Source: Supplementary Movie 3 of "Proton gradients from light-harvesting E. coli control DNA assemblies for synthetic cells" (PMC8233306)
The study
The authors engineer E. coli to overexpress xenorhodopsin, a light-driven inward proton pump, enclose the bacteria in cell-sized compartments, and test whether they can be used to act on pH-sensitive DNA structures.

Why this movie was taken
It tests bacteria and DNA together in one compartment. Surfactant-stabilised water-in-oil droplets, made in a two-inlet microfluidic device, contain the engineered E. coli (OD600 about 20), 1 µM of a pH-sensitive, triplex-forming DNA strand labelled with Cy5, and 1.5 µM of a cholesterol-tagged partner DNA strand. Red is the Cy5-labelled DNA; no separate channel for the bacteria or the partner strand is described. It is a single-panel confocal time series at room temperature. After 30 min in the dark, white light was on for 30 min. A clock in minutes is printed at the top left and reads 170 min in the last frame; the frame interval is not stated. Scale bar 100 µm. The file opens with a title card.

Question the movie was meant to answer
How is the labelled DNA distributed within the droplets, and does this change over time with dark and light?

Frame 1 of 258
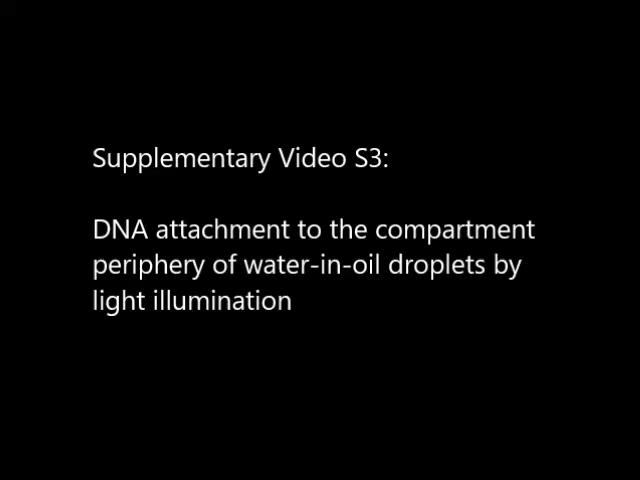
Each droplet is a sealed, cell-sized pool in which engineered E. coli set the pH and a DNA strand responds to it. When lit, xenorhodopsin in the bacterial membrane carries protons from the droplet water into the cells, so dense bacteria in a small, poorly buffered volume should make their surroundings more alkaline. In the dark the pump stops, and protons leaking back out, along with acids from metabolism, should lower the pH again.

The Cy5-labelled strand can read that change. DNA triplexes of this kind are generally held by Hoogsteen pairs that need protonated cytosines, so they stay folded in acid and open as pH rises. The cholesterol-tagged partner probably anchors in the surfactant layer at the droplet edge, where it could capture the opened strand. The prediction is Cy5 spread through the lumen in the dark, and enriched at the periphery after light. Slow cholesterol-driven accumulation or drifting pH could also build a rim, so its timing against the light matters.

The state of the system is still unknown, because this frame is only a title card. It announces DNA attachment to the periphery by illumination, which is the authors' claim and remains to be tested against the droplets themselves.

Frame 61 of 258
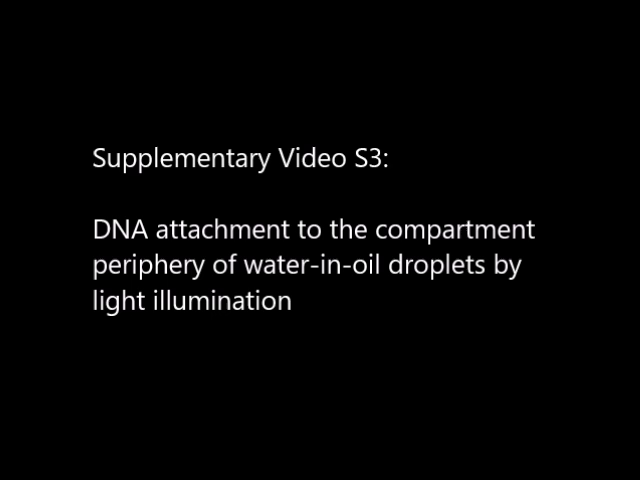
The droplets, bacteria and DNA have not yet come into view: the title card is still showing, so nothing has been learned about where the Cy5-labelled strand sits or what the E. coli are doing to the pH. No experimental time can be read from this stretch either, since the clock in minutes has not appeared, and the lack of change is not evidence that the droplets are stable.

The first droplet images will matter most as a baseline. Cy5 spread evenly through the lumen would fit a strand that is still free in solution, probably a closed triplex, whereas a rim already present in the dark would mean that some attachment does not need the proton pump.

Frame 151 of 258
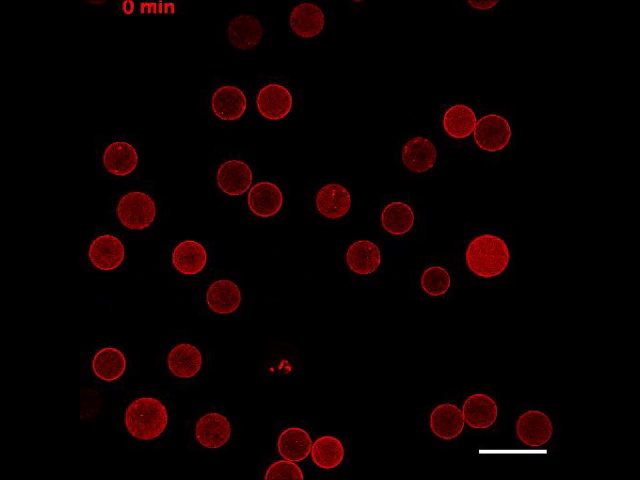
At the start of the clock, most of the Cy5-labelled DNA is still dissolved in the droplet lumen, but some is already at the edge. Nearly every droplet, about 50 µm across, has a filled interior, and many also carry a thin Cy5 rim. The earlier prediction of a purely luminal dark state therefore needs softening, if 0 min marks the start of the dark period, which the clock does not say. Probably the starting pH leaves some triplexes open to bind the cholesterol-anchored partner, or some strand sticks to the interface nonspecifically.

Droplets differ: the brightest large one is almost uniform, while some dimmer ones have clear rims. Uneven mixing of the two inlet streams could vary DNA, partner and bacteria between droplets, though sectioning height also affects the rim. At OD 20, each should hold roughly a thousand E. coli; the grainy lumen may reflect cells excluding DNA, and bright specks may be DNA on clumped cells. Light dependence must now be judged by rim growth against lumen loss.

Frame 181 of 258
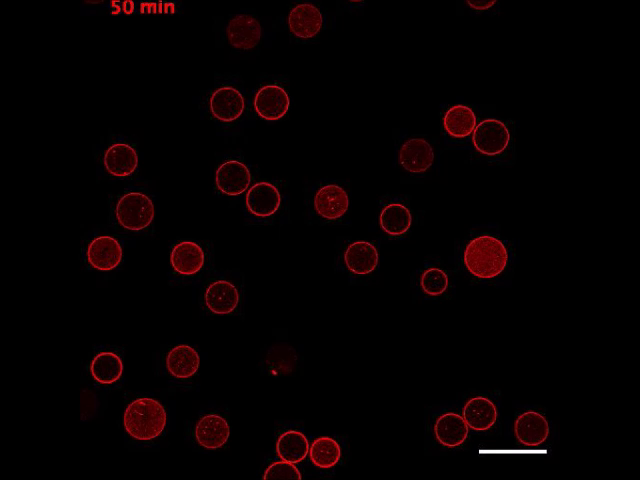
Between 30 and 50 min, the Cy5-labelled DNA leaves solution while the droplet edge keeps its share. Lumen signal stays flat for 30 min, with rims gaining about a tenth, then falls by roughly a quarter by 40 min and a half by 50 min. If the clock starts with the dark period, this turn coincides with the light, as expected if xenorhodopsin draws protons into the E. coli, pH rises and opened triplexes pair with the anchored partner. The flat half hour would then be an internal dark control, arguing against steady light-independent binding.

Rims barely brighten, so not all the lost lumen signal reappears there, and white light may bleach some Cy5. Bleaching alone should dim lumen and edge alike; rims that hold their signal still point to net transfer.

A free strand should diffuse across such a droplet in seconds, so the slow step is probably the pH change or strand displacement onto the partner. Droplets with stronger early rims clear first, whereas the brightest large one loses only about a quarter, perhaps holding more DNA, fewer bacteria or too little partner. Specks in several lumens are probably DNA stuck to cells.

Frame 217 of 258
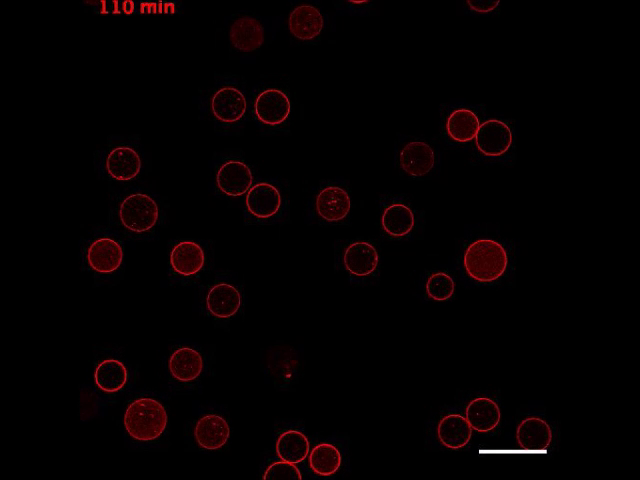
The Cy5-labelled DNA keeps leaving the lumen, but ever more slowly: the median lumen falls from about 45% of its 30-min level at 50 min to 29% at 80 min and 26% at 110 min. Rims persist but dim by about a tenth, so most droplets no longer gain bound signal. If the clock began with darkness, the light went off near 60 min, yet no lumen refills.

Slow proton return is not the easiest explanation. In this study's pyranine droplets, a signal raised by five minutes of light falls back within about ten minutes, though thirty minutes of light could shift pH further. Pairing is not permanent either: in similar droplets, strong acidification released such DNA within 50 s, and binding was half-maximal near pH 5.8 (PMC8053122). Probably the dark pH is simply not acidic enough to refold a triplex once it has paired.

The brightest large droplet now gains a distinct rim as its lumen falls to about 40% of its starting signal, so it responds slowly; excess DNA over partner or binding sites could explain what remains. Bleaching may add to the dimming, but cannot create that rim. A few faint droplets still lack a clear continuous rim, and DNA-bearing specks shift position inside others.

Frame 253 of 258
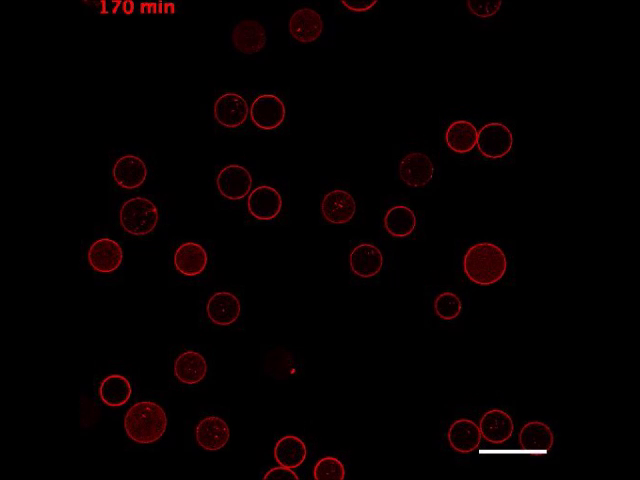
The Cy5-labelled DNA has reached a near-steady distribution: between 110 and 170 min, lumen and rim signals each change by only a few percent and no emptied lumen refills. If the clock began with darkness, this adds up to nearly two hours after the light, so the attachment does not reverse on this timescale. Rims in this study's DNA-only droplets do release the strand when acid is supplied, so pairing with the anchored partner is probably stable at the pH these droplets settle to, rather than irreversible. The stable signal also suggests that bleaching contributes little here.

The brightest large droplet keeps a clear rim around a lumen still holding about 40% of its starting signal. Partner strand exceeds labelled strand on average, so this droplet may have received too little partner, or its pH may have stopped short of full opening. Slow binding that never needed the pump should have kept draining it, unless partner ran out. One faint droplet shows a weak rim dotted with specks and the faintest shows no clear rim, consistent with little captured strand.

Specks elsewhere keep changing position, so DNA-bearing particles, probably cells or cell clumps, remain mobile in fluid lumens; this does not show whether the cells are alive.

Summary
Xenorhodopsin in the *E. coli* membrane should carry protons from the droplet water into lit cells, raising the pH around them. This is expected to open the Cy5-labelled triplex, which can then pair with the cholesterol-tagged partner; in similar droplets such a partner anchors in the surfactant layer (PMC8053122). Neither pH, bacteria nor partner is imaged, so the movie shows only where the labelled DNA goes.

At 0 min most DNA is dissolved in the lumens of droplets about 50 µm across, although many already carry a thin rim. For 30 min lumen signal is flat and rims gain only about a tenth. Between 30 and 50 min the lumens lose about half their signal while rims hold theirs, so the edge share rises. Because rims gain little, part of the loss is unaccounted for and may be bleaching during the light; bleaching alone should have dimmed the rims too. Clearing slows after 60 min, and from 110 to 170 min the distribution is nearly steady, with no lumen refilling. Droplets differ throughout: many end as thin shells, several, including the brightest large one, keep about 40-50% of their lumen signal within a rim, and a few stay faint with a weak rim or none.

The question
The labelled DNA shifts from mostly luminal to mostly peripheral in many droplets, and frames 151 (0 min), 181 (50 min), 217 (110 min) and 253 (170 min) show this clearly. The dependence on light is supported but not proven. No light mark appears, but if the clock starts with the dark period, the flat first 30 min is a baseline in the same droplets and the drop begins with illumination, as a pump-driven pH rise predicts. Steady pump-independent binding would not pause for half an hour and then accelerate. However, rims exist at the outset and do not reverse after the presumed light-off near 60 min. Droplets kept dark, or holding bacteria without the pump, with a pH reporter, would settle it.

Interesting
First, droplet size does not predict how much DNA stays in the lumen: several droplets just under 50 µm keep as large a fraction as the two largest. Droplets that begin with more luminal Cy5, or weaker rims, keep more, which suggests that unequal loading of DNA and partner limits capture. The correlation is clear in about twenty droplets, its cause is not; label partner and bacteria alongside Cy5.

Second, bright specks persist and move inside several lumens, and one very faint droplet holds a bright clump. In this study's vesicle recording, where cells are visible, some bacteria carry the labelled DNA, so specks are probably cells or clumps that remove DNA from the switchable pool. I am confident of the specks, less of their identity; image bacteria and a dead-cell dye with Cy5, and test DNA without bacteria.

Third, attachment lasts to 170 min, although the study's pyranine droplets lose their light-induced signal within about ten minutes and its DNA-only droplets release the strand in acid. Pairing may therefore persist at a dark pH too mild to undo it, a form of hysteresis. Persistence is clear, its cause is not; acidify rimmed droplets stepwise while recording pH, and photobleach part of a rim to see whether bound DNA exchanges with the lumen.

